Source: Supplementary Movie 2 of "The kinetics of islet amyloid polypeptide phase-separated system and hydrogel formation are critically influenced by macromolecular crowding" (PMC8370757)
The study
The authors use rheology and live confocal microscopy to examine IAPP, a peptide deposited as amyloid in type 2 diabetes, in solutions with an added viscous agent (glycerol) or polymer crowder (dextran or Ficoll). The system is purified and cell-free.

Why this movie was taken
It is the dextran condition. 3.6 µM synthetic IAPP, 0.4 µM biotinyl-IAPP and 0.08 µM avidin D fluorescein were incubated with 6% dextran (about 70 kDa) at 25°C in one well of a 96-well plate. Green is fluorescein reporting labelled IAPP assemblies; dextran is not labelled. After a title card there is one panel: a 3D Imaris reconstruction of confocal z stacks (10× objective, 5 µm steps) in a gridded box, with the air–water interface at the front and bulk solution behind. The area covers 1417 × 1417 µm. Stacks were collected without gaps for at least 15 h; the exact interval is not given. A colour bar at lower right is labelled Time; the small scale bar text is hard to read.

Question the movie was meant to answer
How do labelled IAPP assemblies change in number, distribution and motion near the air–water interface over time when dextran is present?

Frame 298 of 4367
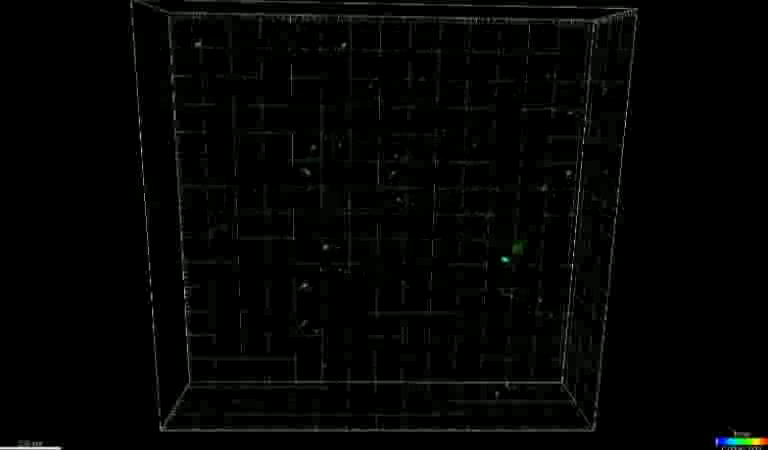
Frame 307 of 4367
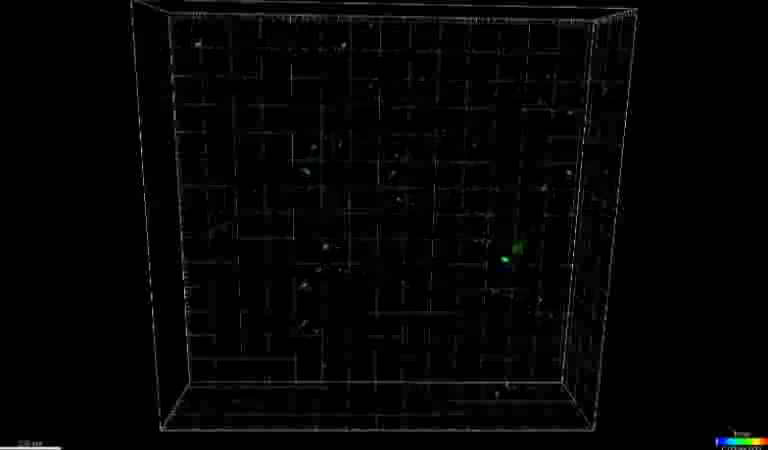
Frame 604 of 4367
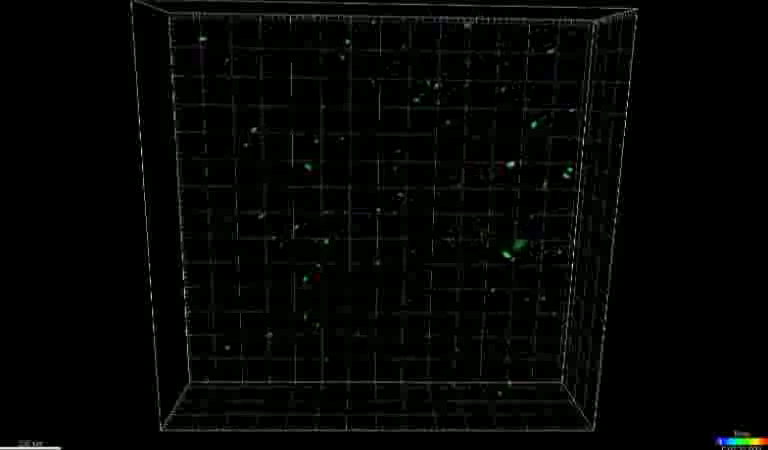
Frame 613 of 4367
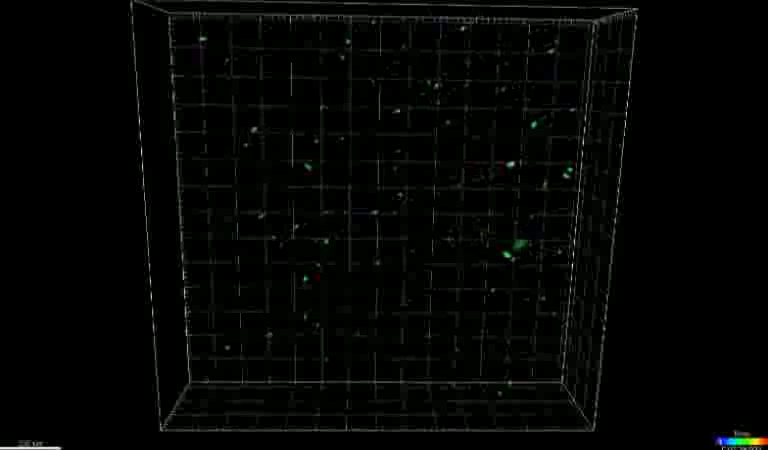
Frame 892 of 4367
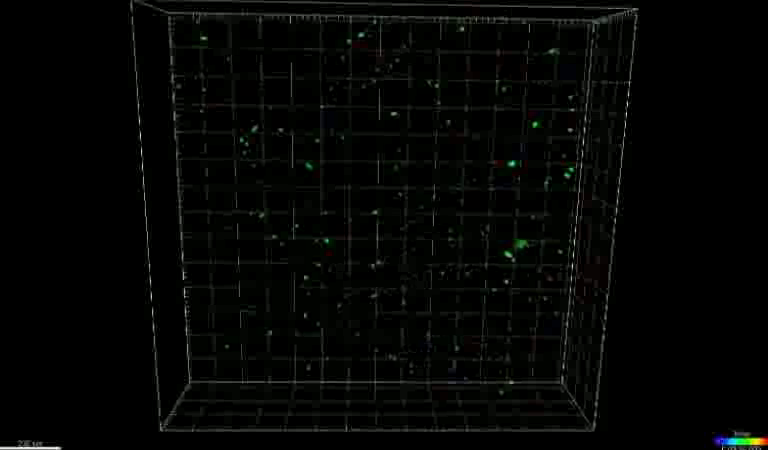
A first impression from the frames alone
The settled population creeps unevenly, largely against the arrival heading, and may slow with time. Seen: bodies called stationary shift slowly while the box stays fixed. The old bright body on the cluster's side of the upper middle moves toward the upper edge by a few tens of micrometres; much of this falls before about frame 650 and little after about frame 2100. Bodies around the pair also shift outward toward their own side edge, while those on the cluster's side show little such sideways shift. Sizes are rough readings from compressed frames. Inference: uneven displacement is not rigid stage drift alone. It would fit a peptide film or weak gel that is stretched by flow or evaporation and stiffens as IAPP accumulates. A slow return flow in the layer holding the bodies is the main alternative. The slowing would then record the mechanical ageing of the IAPP layer, which ties the imaging to the study's rheology.

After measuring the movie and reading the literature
Settled amyloid clumps keep creeping after they slow
In one well, amyloid clumps that look settled near the liquid surface slow sharply early on but then keep sliding unevenly to the end of the movie, so their pattern appears stretched by about 1.5 percent, though a slow tilt of the layer could mimic part of this.

What cannot be tested comes first. No well lacks IAPP, no inert beads were filmed, and this is a flat rendering of a 3D box with no readable clock. The cause of the motion therefore stays open.

The motion itself is real. In this one well, 56 of 59 features that look settled shift by more than a pixel between frames 2100 and 4270, while the drawn box moves by 0.02 px at most. The left side rises and the right side slides outward, far beyond chance. Over frames 1000-4270 the same 46 bodies spread by 1.5% along one axis (95% range 0.8-2.0) and by almost nothing across it.

The first reader expected this creep to fade as the peptide layer hardens. Early on it does: 10 of 12 bodies moved more than twice as fast in frames 370-600 as later. After frame 1000 the strain per third is 0.42, 0.44 and 0.44%. Upward motion was larger in the last third than the first in 35 of 46 bodies, while sideways motion faded in 41 of 46. The statement that little happens after frame 2100 is wrong for the named body, which rises 3.4 px after it and 2.1 px in the 1500 frames before.

A plausible biological reading is that aggregates become held in a weak gel that is still pulled from elsewhere. Bulk dextran-IAPP gels stiffen over about 1-3 h and then hold nearly steady, which roughly fits an early slowdown and a steady rate afterwards if movie time is even. The authors already describe progressive immobility and late whole-system movement caused by gelation outside the view. What they do not give is the uneven map or its rate; their speed plot subtracts mean flow and levels well above the creep measured here.

Several results count against a strong claim. The other dextran well compacts and then nearly stops; the steady extension is not clearly present in any of the three other movies, although all three move unevenly. A slow tilt or height change of the layer, seen through perspective, is disfavoured with the box's own geometry but nearly as good as stretching if that geometry is left free. Early tracks are few, and the opposite heading of arriving bodies was seen by eye but not measured well.

The outcome is a small, quantified case of behaviour the paper mentions in words. Mechanical ageing is not shown. Raw stacks and inert beads would decide between stretch, tilt and flow.

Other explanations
1. Layer height change or tilt seen through perspective, 0.25. FOR: free-vanishing-point rigid model reaches 0.885 v 0.847 px (1000-4270) and 0.648 v 0.614 (2100-4270); late Movies 1 and 4 show near-equal x and y dilation. AGAINST: that optimum is at the search corner (318,-25), while box corners give (364,65), leave-one-out (345-369, 52-84); with hand value (378,75) it does worse, 1.04 v 0.85 and 0.71 v 0.61 px. Not excluded.
2. Slow return flow carrying unconnected bodies, 0.15. FOR: creep appears opposite to arrivals (by eye); a shear flow also gives a smooth field. AGAINST: early slowing while arrivals keep coming; heading poorly measured.
3. Stiffening film with steadily decaying creep, the reader's version, 0.07 as the whole account. FOR: early slowdown; rightward motion fades. AGAINST: upward motion grows in 35 of 46 bodies and strain per third is constant.
4. Stage drift or in-plane rotation alone, <0.03: rejected by permutations and model errors. A uniform drift component may be mixed in.
5. Video coding, <0.03: reference frames refresh about every 304 frames and positions step, but box edges stay fixed; frames before 313 are poorly encoded and excluded from timing.

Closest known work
Nearest, opened: PMC8370757 (the source). Same: early immobilisation and late whole-system coordinated movement blamed on gelation outside the view. Different: the motion is not mapped or given a rate; left as new are the unequal field, the 1.5% apparent one-axis strain in Movie 2 and its non-decaying rate. PMC4989184 (opened by passages; same group): IAPP forms a gel-like layer at the air-water interface from about 0.5 h; no particles or creep. The group's earlier tracking paper (source ref. 29) was not found in the open set and is unread; it could contain the same observation. Searches in checks gave no closer title or abstract; none of those opened.

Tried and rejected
Rigid drift, rotation and depth change as sole causes did worse than linear deformation. Freeing the vanishing point nearly closed the gap, against my reading. Early motion before frame 313 was rejected for encoding. Arrival linking found 2 tracks while missing visible streaks, and the onset regression was inconclusive, so neither is evidence on heading. No stack interval from frame periodicity, no time from the colour bar. First multi-movie run ran out of memory, redone. Movie 4 before frame 1900 had too few tracks. The filter meant to isolate static features as a noise floor caught none, so the floor rests on box registration and grid-like tracks.

